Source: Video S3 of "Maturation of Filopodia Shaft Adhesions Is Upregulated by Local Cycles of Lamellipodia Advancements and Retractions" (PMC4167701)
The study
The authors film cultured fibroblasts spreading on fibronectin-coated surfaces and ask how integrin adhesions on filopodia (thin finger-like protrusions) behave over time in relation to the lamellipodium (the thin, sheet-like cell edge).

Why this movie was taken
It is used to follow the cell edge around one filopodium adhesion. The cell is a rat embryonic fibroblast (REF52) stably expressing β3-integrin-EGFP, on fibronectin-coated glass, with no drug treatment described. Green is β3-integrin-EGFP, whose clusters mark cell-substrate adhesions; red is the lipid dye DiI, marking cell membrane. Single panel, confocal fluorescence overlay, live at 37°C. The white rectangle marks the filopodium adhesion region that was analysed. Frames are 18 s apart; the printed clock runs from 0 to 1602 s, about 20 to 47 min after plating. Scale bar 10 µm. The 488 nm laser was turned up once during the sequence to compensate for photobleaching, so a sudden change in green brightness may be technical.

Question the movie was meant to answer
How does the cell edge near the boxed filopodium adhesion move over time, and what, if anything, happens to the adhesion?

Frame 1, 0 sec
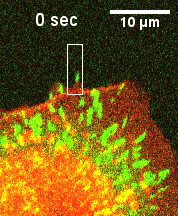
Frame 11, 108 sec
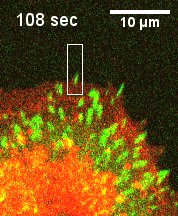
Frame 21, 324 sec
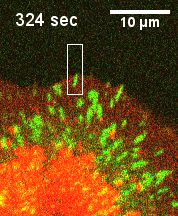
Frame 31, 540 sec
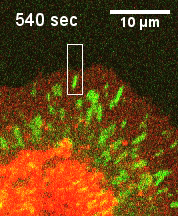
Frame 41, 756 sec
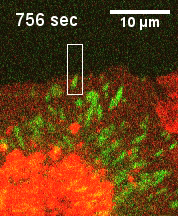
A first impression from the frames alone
Protrusion may sweep along the margin in one direction as a lateral wave. Seen: the most advanced part of the sheet lies on the far-side flank at 126-162 s, just to the corner-adhesion side of the box at 234 s, and on the corner side and beyond-corner flank by 270 s. A second pass may follow: lobe on the far side at 432 s, near the corner at 468 s, shoulder beyond the corner at 504 s. The lobe crosses roughly 8 µm in about a minute or slightly more. Established: spreading cells can show lateral actin/protrusion waves. Inference: the edge's advance and retreat at the box could be one wave passing rather than an independent local cycle, so the adhesion may modulate a wave instead of setting the edge. By 540 s the lobe is back near the box, so the direction is not fixed.

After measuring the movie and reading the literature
Cell edge bulge moves sideways, once clearly
In one movie of one spreading fibroblast, an edge bulge slid sideways about 10 µm in roughly 100 s once clearly and perhaps a second time, while the rest of the edge moved in and out in blocks; lateral edge waves of this kind are already described.

A spreading fibroblast pushes its thin edge out and pulls it back. The first reader proposed that these cycles are one bulge sweeping along the whole margin. I traced the membrane edge in every frame, using the printed clock because about one frame in six is missing.

What counts against it comes first. There is one clear pass and one weak one, in one cell. A test of direction is null when limited to the edge up to the corner adhesion (54-702 s, 0.18, p 0.50), null for the second pass alone (-0.28, p 0.37) and null in every later window. It is positive only with the far flank included (first pass 0.75, p 0.005; 54-702 s 0.57, p 0.033), among eight windows chosen after seeing the lead. None of four other movies showed a significant direction, although a single pass could escape this test. I did not run a null for chance ordering of patches.

What is seen: in the first pass the flank left of the boxed adhesion, over 10 µm wide, rose and fell as one piece, with half-fall at 200-202 s. To the right the retraction is staggered, reaching successive positions at 200, 233, 272, 280, 290, 307 and 312 s: about 10 µm at roughly 6 µm/min. A plain column measurement agrees, as do three thresholds, and the adhesions barely drift. But the flank beyond the corner adhesion rose at about 200 s, before the corner at about 240 s, so it did not receive the lobe from the left. The second pass runs roughly the same way at 390-525 s, with positions out of order and timings that depend on the window.

For the adhesion, the first rise and fall across most of the box show no resolvable lag and match the left flank. So in this event the cycle there belongs to a segment wider than the box. That partly supports the reader's doubt that it is an independent local cycle. It does not show a wave crossing the box or an adhesion modulating one. Retraction pausing at the box at 216 s hints at a barrier, in one event that cell shape could also explain. Mechanism is untested: no actin or myosin label.

The source paper analysed only the 2.5 µm box (Fig. 3, Fig. S2), and I found no lateral motion reported in the passages searched. The nearest paper I opened says lateral edge waves are common in slow-moving cells, especially during spreading. What is left is one more instance.

Verdict: one clear and one weak lateral pass, a new case of a known kind, of modest interest.

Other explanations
(1) Independent patches whose phases happen to line up, about 0.35: for, independent right-flank rise, null spectra when limited to ≤30°, null for pass 2 and later, 0 of 4 other movies; against, near-monotonic half-fall over about 10 µm in pass 1, also in columns. (2) Adhesions as barriers, about 0.2 as a contributing factor: for, at 216 s the retraction step lies at the box, and fronts meet near the corner adhesion; against, one event, and the corner shape alone could do it. (3) Drift, threshold or radial geometry, under 0.05: drift ≤0.3 px, order kept across thresholds and in columns. (4) Contact with the red neighbour, under 0.05: it enters around 700-756 s, after both passes (a check and supplied frames).

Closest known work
Nearest opened: PMC3305346 (Driscoll 2012, opened at passages). It states that wave-like protrusion dynamics are common in a wide range of slow-moving cells, especially during spreading (citing Döbereiner 2006), and that waves travelling along the edge are a known state. Same: lateral travel of protrusion during spreading. Differs: its own data are Dictyostelium curvature waves at about 11-35 µm/min; here about 6 µm/min in one REF52 cell next to filopodia adhesions. Left as new: only this instance, and the untested hint that fronts pause at filopodia adhesions. Döbereiner et al. 2006 PRL: not opened, not found in the open collection. Barnhart et al. 2017: not opened, title only, from the reference list of PMC5923236 (opened at passages). PMC4766498 (opened at passages): Rho GTPases at the fibroblast edge; nothing on lateral waves in the passages seen. PMC3542403: not available.

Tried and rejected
Whole-margin single wave: rejected, left flank moves as a block and right flank rises first. Repeating one-way wave: not supported, no asymmetry after 378 s and 0 of 4 other movies. Drift and segmentation artefacts: rejected. The reader's speed (8 µm in about a minute) is somewhat fast: about 10 µm in 75-100 s in pass 1. Not run: a chance-ordering null for the half-fall times; map of S8; actin reporter (not available).

